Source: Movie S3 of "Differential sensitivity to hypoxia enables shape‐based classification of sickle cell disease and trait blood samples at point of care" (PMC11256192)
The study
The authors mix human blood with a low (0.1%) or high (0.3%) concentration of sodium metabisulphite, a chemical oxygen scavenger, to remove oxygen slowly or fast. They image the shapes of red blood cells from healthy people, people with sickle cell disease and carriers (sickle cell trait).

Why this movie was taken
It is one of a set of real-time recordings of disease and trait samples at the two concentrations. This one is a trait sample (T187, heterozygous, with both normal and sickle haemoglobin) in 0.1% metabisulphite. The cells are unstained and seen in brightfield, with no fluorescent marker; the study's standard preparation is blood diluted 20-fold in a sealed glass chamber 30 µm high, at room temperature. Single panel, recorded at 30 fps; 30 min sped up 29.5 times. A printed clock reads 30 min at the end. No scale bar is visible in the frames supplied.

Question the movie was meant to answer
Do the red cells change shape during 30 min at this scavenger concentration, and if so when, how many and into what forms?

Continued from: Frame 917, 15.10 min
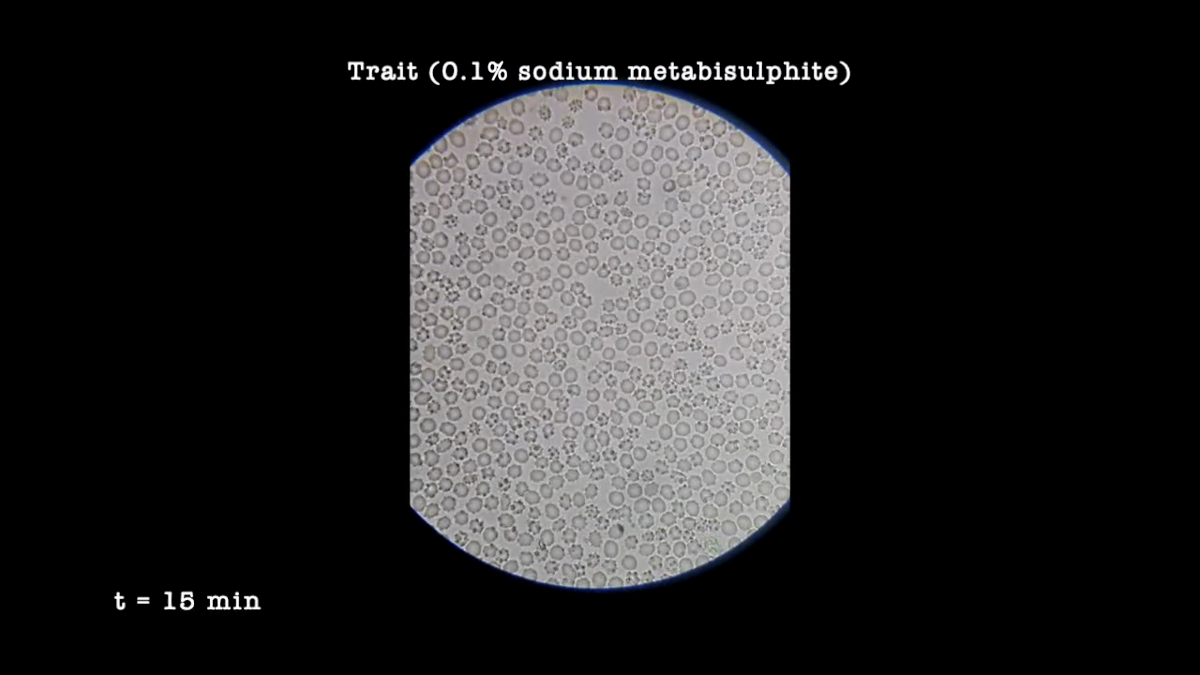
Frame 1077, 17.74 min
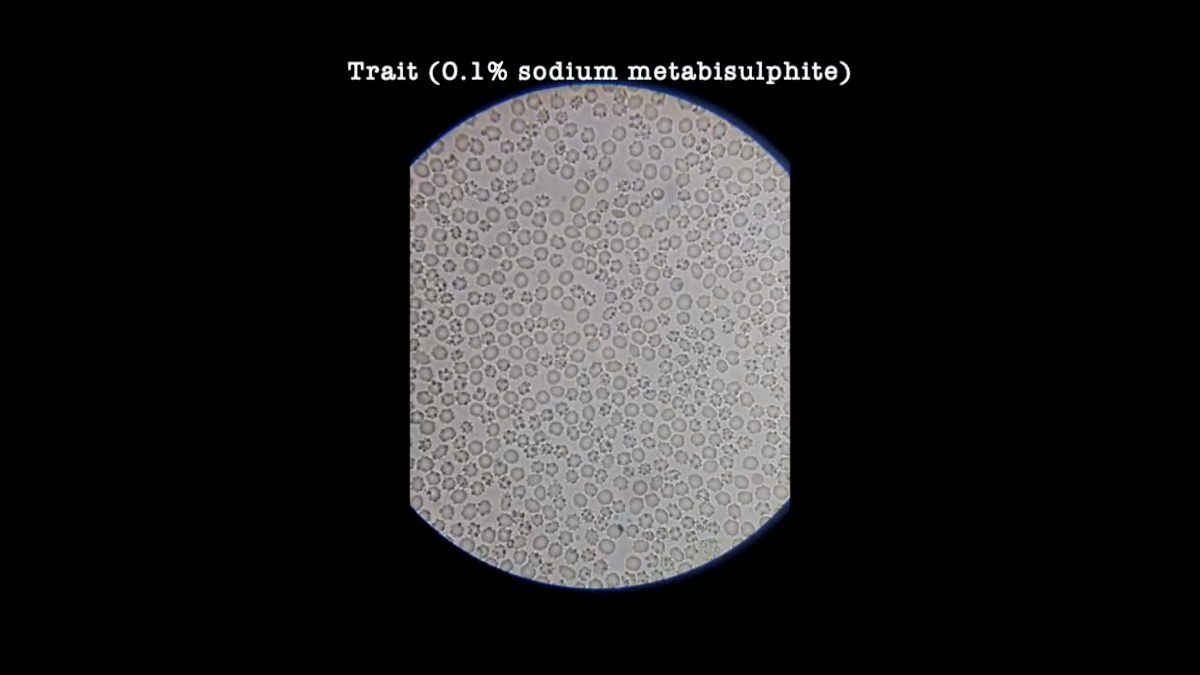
The red cells still show no sickling at nearly 18 minutes, but they continue to crenate. Spiculated cells have crept up to about half of the field, and individual discs can be followed as their rims scallop and then break into short spicules, while neighbours in equal focus stay smooth. No group stretches into crescents or long points, so any haemoglobin polymer still cannot visibly bend the membrane. The even spacing of the spicules points to a membrane or medium effect.

One slim, dark, lens-shaped cell in the upper field could be mistaken for early sickling. It is the narrow cell present since the first minute: it keeps the same length and width through these minutes while turning and drifting. Growing fibres should have lengthened it or sharpened its ends, and a disc merely tilted should by now have shown its face, so an already elongated, lightly crenated cell is more likely.

The bright-centred object moves about one cell width with nearby cells, while a speck on the glass stays fixed. Its earlier hold on the glass was therefore loose, as a weakly adhering cupped red cell's would be. Weak flow evidently still carries the cells.

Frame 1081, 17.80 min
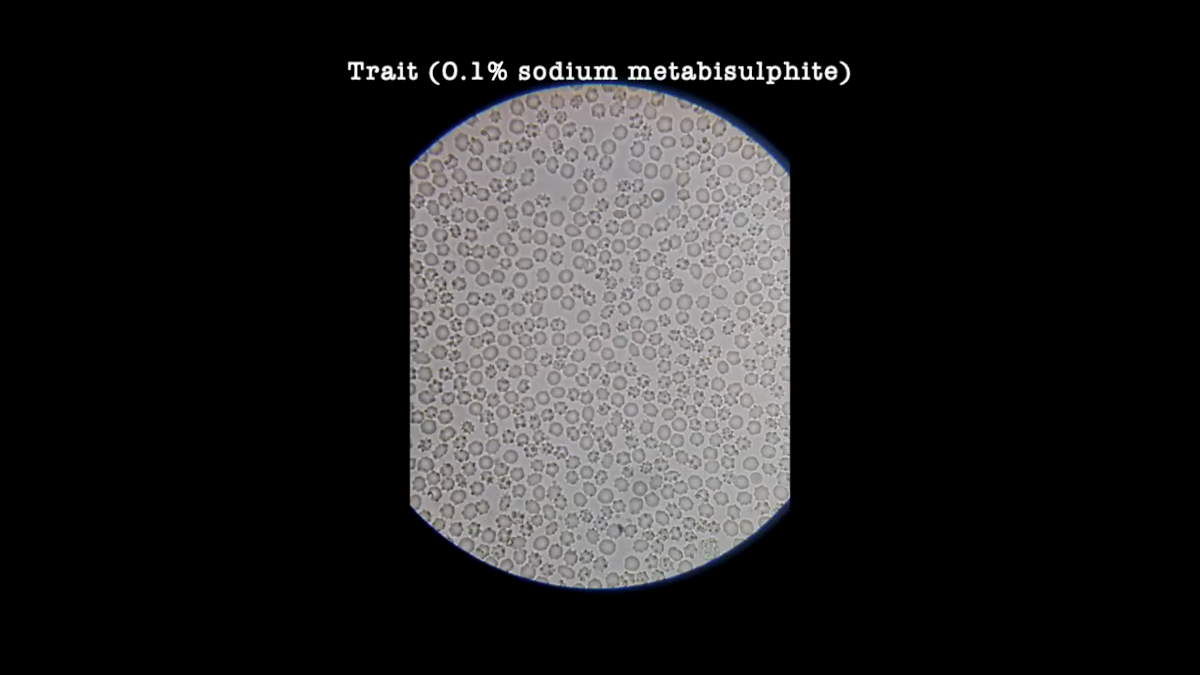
The red cells hold their shapes over these four seconds. Discs and echinocytes can be matched one to one, and none stretches into a crescent or grows a long point, so polymer large enough to bend the membrane is still not evident. The slim cell stays short, with small bumps along its margin, as an already elongated, crenated cell would. A notched cell near the upper left edge keeps its indentation unchanged, as a folded or already damaged cell would.

Calling the non-echinocytes simply smooth discs was too coarse: many are slightly angular or carry a few rim bumps. They form a graded series with the fully spiculated cells, suggesting different degrees of the same membrane crenation rather than fibre-driven distortion. Cells followed over the preceding minutes move along that series toward more spicules, though this pause is too short to show it.

The bright-centred object stays beside the same neighbours. With drift almost absent, that does not test whether it is attached.

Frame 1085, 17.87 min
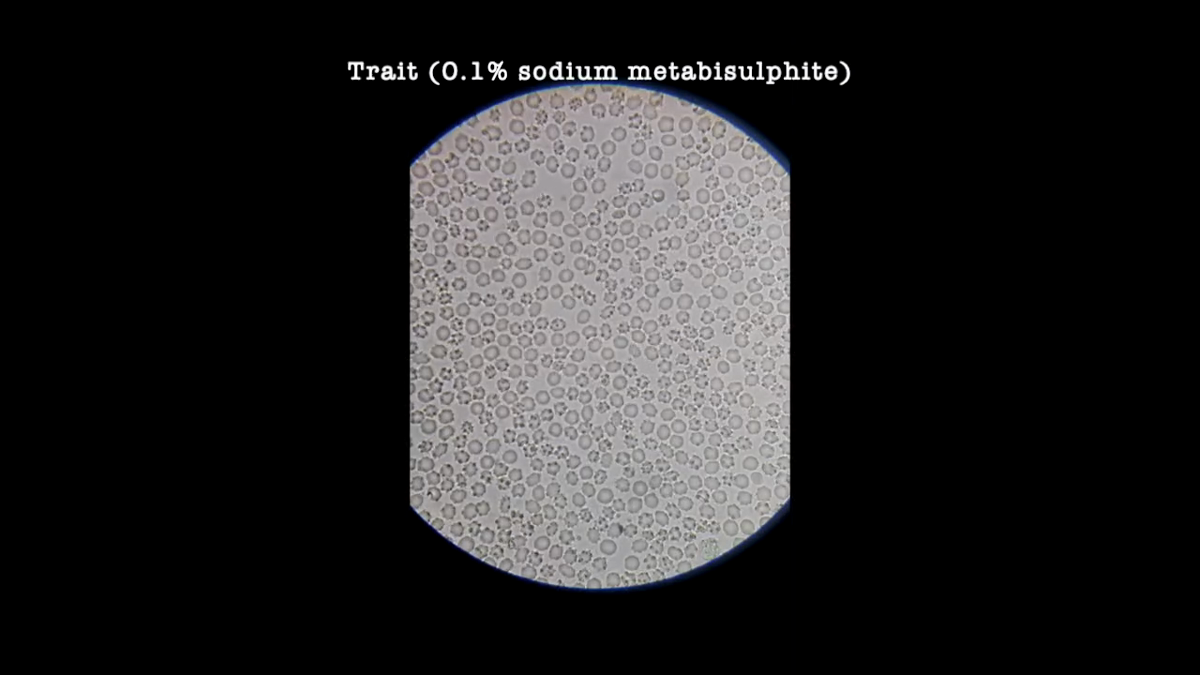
The red cells again hold their shapes over these four seconds, with no new crescents or long points. Echinocytes keep short spicules around their rims, and the slim, bumpy cell in the upper field neither lengthens nor sharpens. Any sickle haemoglobin fibres therefore remain too few or too short to bend the membrane visibly. So brief an interval adds little about slower polymer growth and nothing direct about oxygen loss.

One spiculated cell near mid-field now presents a narrower, slanted profile but keeps its bumps. It is probably a crenated disc tipping partly on edge. Sickling can be fast once fibres nucleate, but I would expect a smoother, more drawn-out cell that stays that way.

Some cells creep by a small fraction of their width in differing directions, while the bright-centred object and a nearby speck hardly move. With so little drift, this still does not settle whether the object is attached.

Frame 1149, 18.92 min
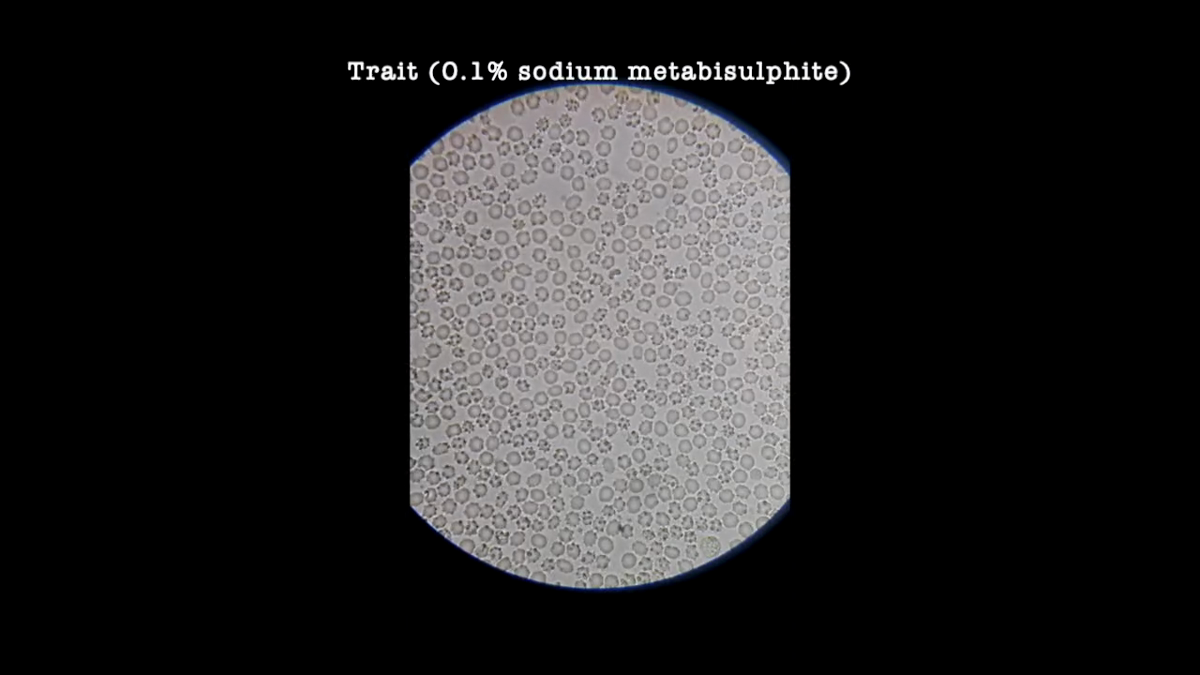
The trait cells still show no clear sickling at nearly 19 minutes: most cells are discs, round or slightly angular, or echinocytes with short spicules around the whole rim, in roughly equal numbers. A few small, dark, comma-like profiles now stand out near mid-field. The clearest was an ordinary echinocyte a minute earlier and stays short, so it is probably a cell tipping on edge or folding, but it deserves following because early fibre distortion could begin this way. The slim cell turns again but keeps its length, width and bumps, which fits a cell elongated from the start and not a lengthening sickle.

The bright-centred object gradually loses its bright centre and broadens slightly into what looks like an ordinary disc, without moving far. That is best read as a cupped red cell that has flattened.

Near the lower right edge, a granular cell wider than any red cell now looks rounder. It is probably a white cell, perhaps a granulocyte, holding its place while red cells drift slightly around it.

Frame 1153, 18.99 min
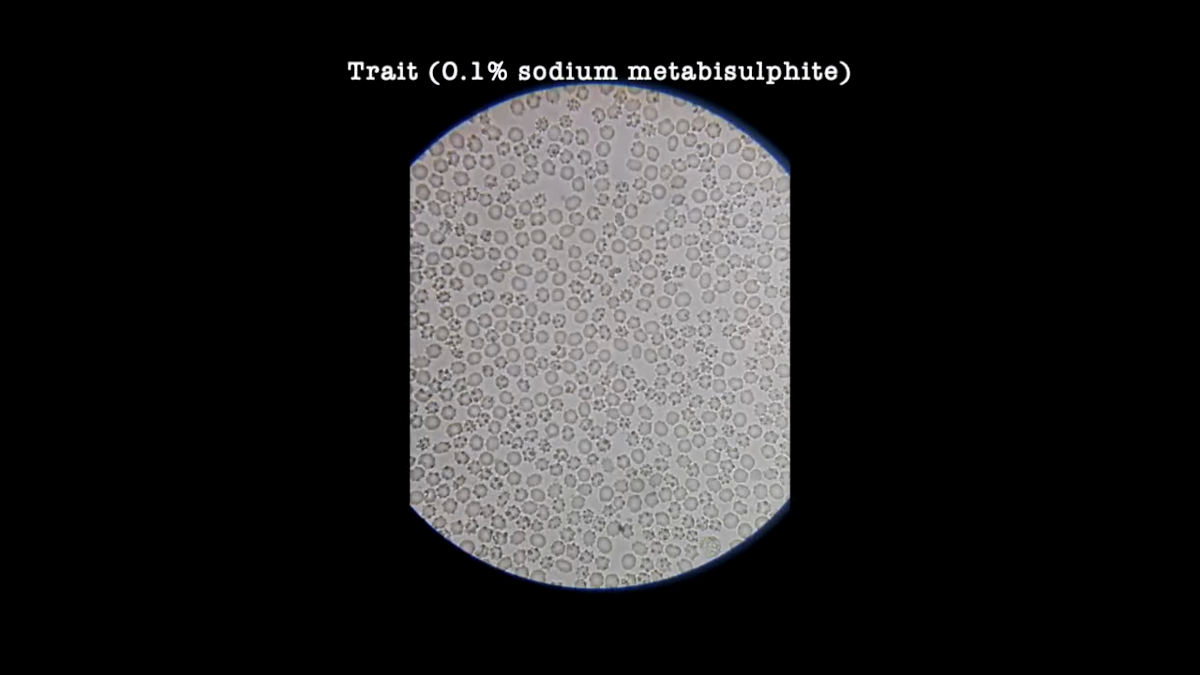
The trait cells still do not sickle over these four seconds. Discs and echinocytes match one to one, and none draws out into a long point, so fibre growth strong enough to bend a membrane remains unseen.

The small comma-like profiles near mid-field persist, so they are not momentary flicker. Each keeps a short hook beside a bright patch, without lengthening or sharpening. That fits a folded or cupped cell seen partly from the side, although four seconds cannot exclude slow fibre growth or a fragment.

One or two cells in the lower field have faint outlines, without the dark rim and bright halo of their neighbours. Their interiors are about as dark as those of nearby discs, so there is no sign that they have leaked haemoglobin. They may be flattened against the glass or lie at a slightly different depth.

The probable white cell stays round and granular in the same place. Red cells shift only slightly, so drift is too weak to test whether the hooked cells turn.

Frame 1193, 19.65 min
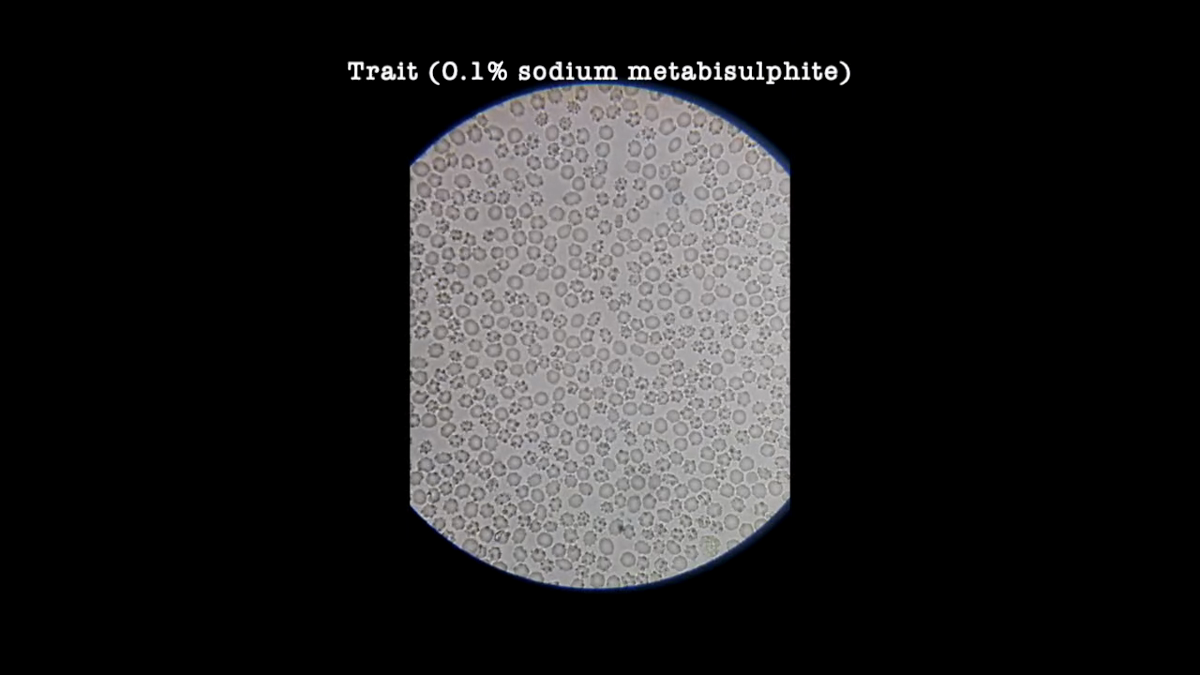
The trait cells still do not sickle over these 40 seconds. Most smooth or angular discs keep their outlines, echinocytes keep short spicules around the whole rim, and none grows a long point, so any fibres remain too few or too short to bend the membrane.

The hooked profiles near mid-field persist without lengthening, and the one among the slim cell's former neighbours changes in contrast as it shifts. A stiffening sickle should hold or extend its shape, so folded or tilted cells remain more likely. A few smooth cells in the upper field look more oval, one almost lemon-shaped, and another oval near the top swings its long axis round. Tilting probably explains these, although the lemon-shaped cell is worth following as a possible early stretch.

Spicules look bolder across much of the field, but crispness varies over the interval, so I cannot call this new crenation. Cells creep by only a fraction of their width, and the probable white cell remains round and granular.

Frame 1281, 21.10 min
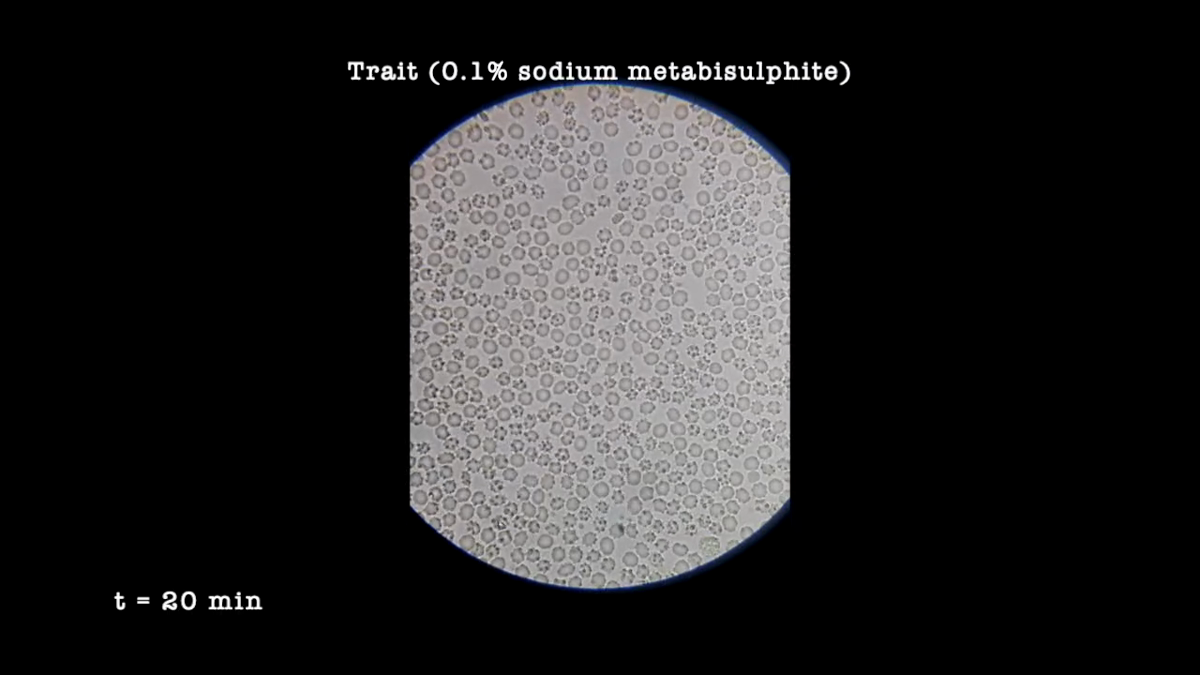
The trait cells pass the printed 20-minute mark without visible sickling. Smooth or angular discs and echinocytes persist side by side, and no group stretches into crescents or long points, so any sickle haemoglobin polymer still cannot visibly bend the membrane.

The lemon-shaped cell I flagged as a possible early stretch does not lengthen: its pointed ends soften and it now looks like an ordinary oval disc. Growing fibres should hold or extend a distortion while oxygen keeps falling, so tilting is the better explanation. The slim, bumpy cell in the upper field swings from upright to slanted without sprouting points or changing its dimensions, again like a cell that was already elongated. The hooked profile near mid-field also stays short. One smooth cell right of centre has a tapered end, but I cannot trace its origin securely; it is a single candidate to follow.

Weak flow still moves many red cells by up to about a cell width, opening and closing gaps, while the probable white cell stays in place, perhaps adhering to the glass.

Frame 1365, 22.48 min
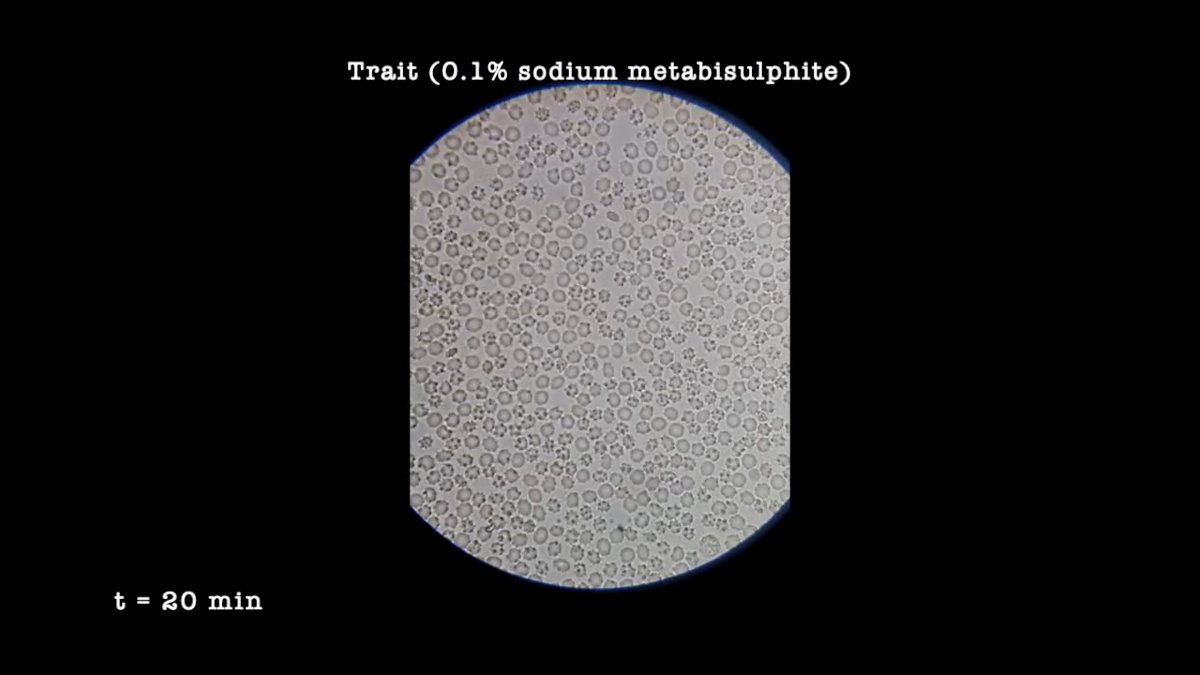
The trait cells still show no definite sickling by about 22.5 minutes. Discs persist among echinocytes, which now make up somewhat more than half of the cells, and no group draws out into crescents or long points. Any haemoglobin polymer remains too sparse or too short to stretch the membrane visibly, whether because oxygen is still too high or because normal haemoglobin is holding back nucleation.

One smooth cell right of centre changes in a different way. It had stayed round or slightly oval since early in the recording; now one side flattens and then caves in, leaving a C-shaped outline. This could be a first slight fibre distortion, but a disc buckling into a cup would look the same, and it grows no points.

The slim, bumpy cell in the upper field slants the opposite way without changing size, as an already elongated cell would. Two small dark profiles stand out late near the left side; one, slim and bumpy, lies where a rounder crenated cell was seen shortly before, so it has probably tipped on edge.

Slow drift rearranges red cells by up to about a cell width, while the probable white cell stays in place.

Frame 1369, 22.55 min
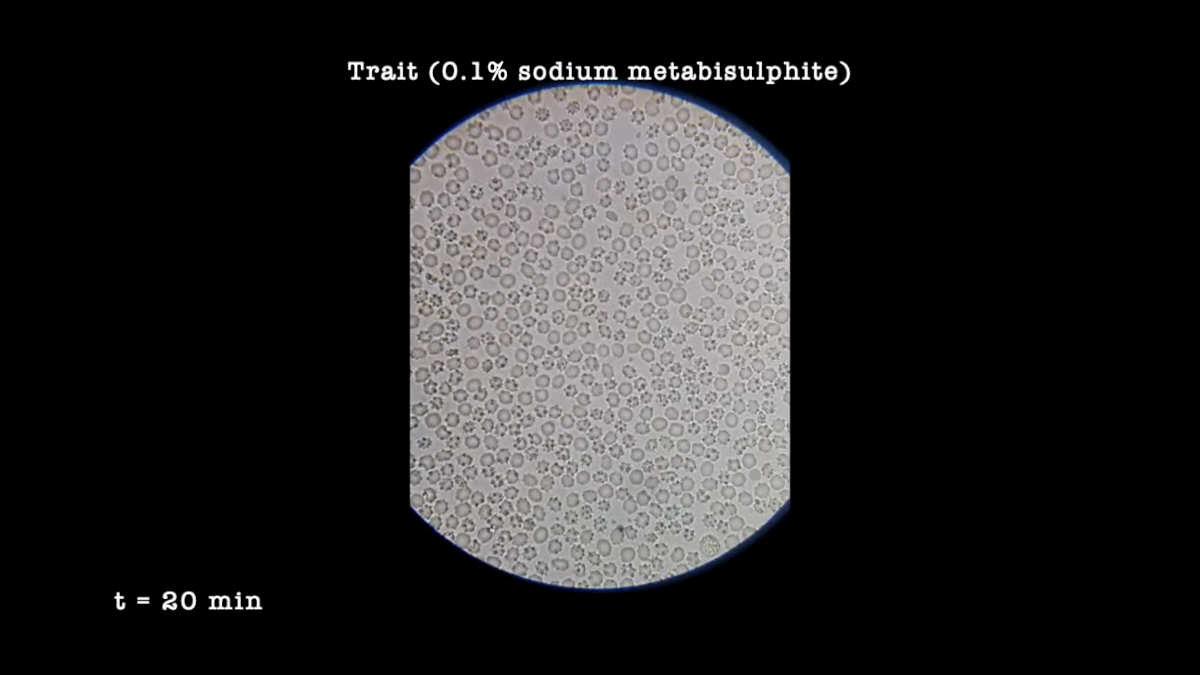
The trait cells do not sickle over these four seconds. Discs and echinocytes match one to one, and no cell extends a long point, so fibres strong enough to bend the membrane are still not evident; a pause this short cannot exclude slow polymer growth.

The slim, bumpy cell near the left side swings from a slant to nearly level, then looks broader and knobbly. A cell stiffened by fibres could also turn, but its narrow outline should persist, so this supports an echinocyte tipping on edge. Near the lower left rim, a dark hook fades to a bright patch within the same seconds, more like a folded cell or fragment tilting or shifting through focus than a growing fibre bundle.

A smooth cell just right of centre, tapered at its ends, keeps that shape without lengthening. It may be the tapered cell I lost, but I cannot confirm that. Most other cells barely move.

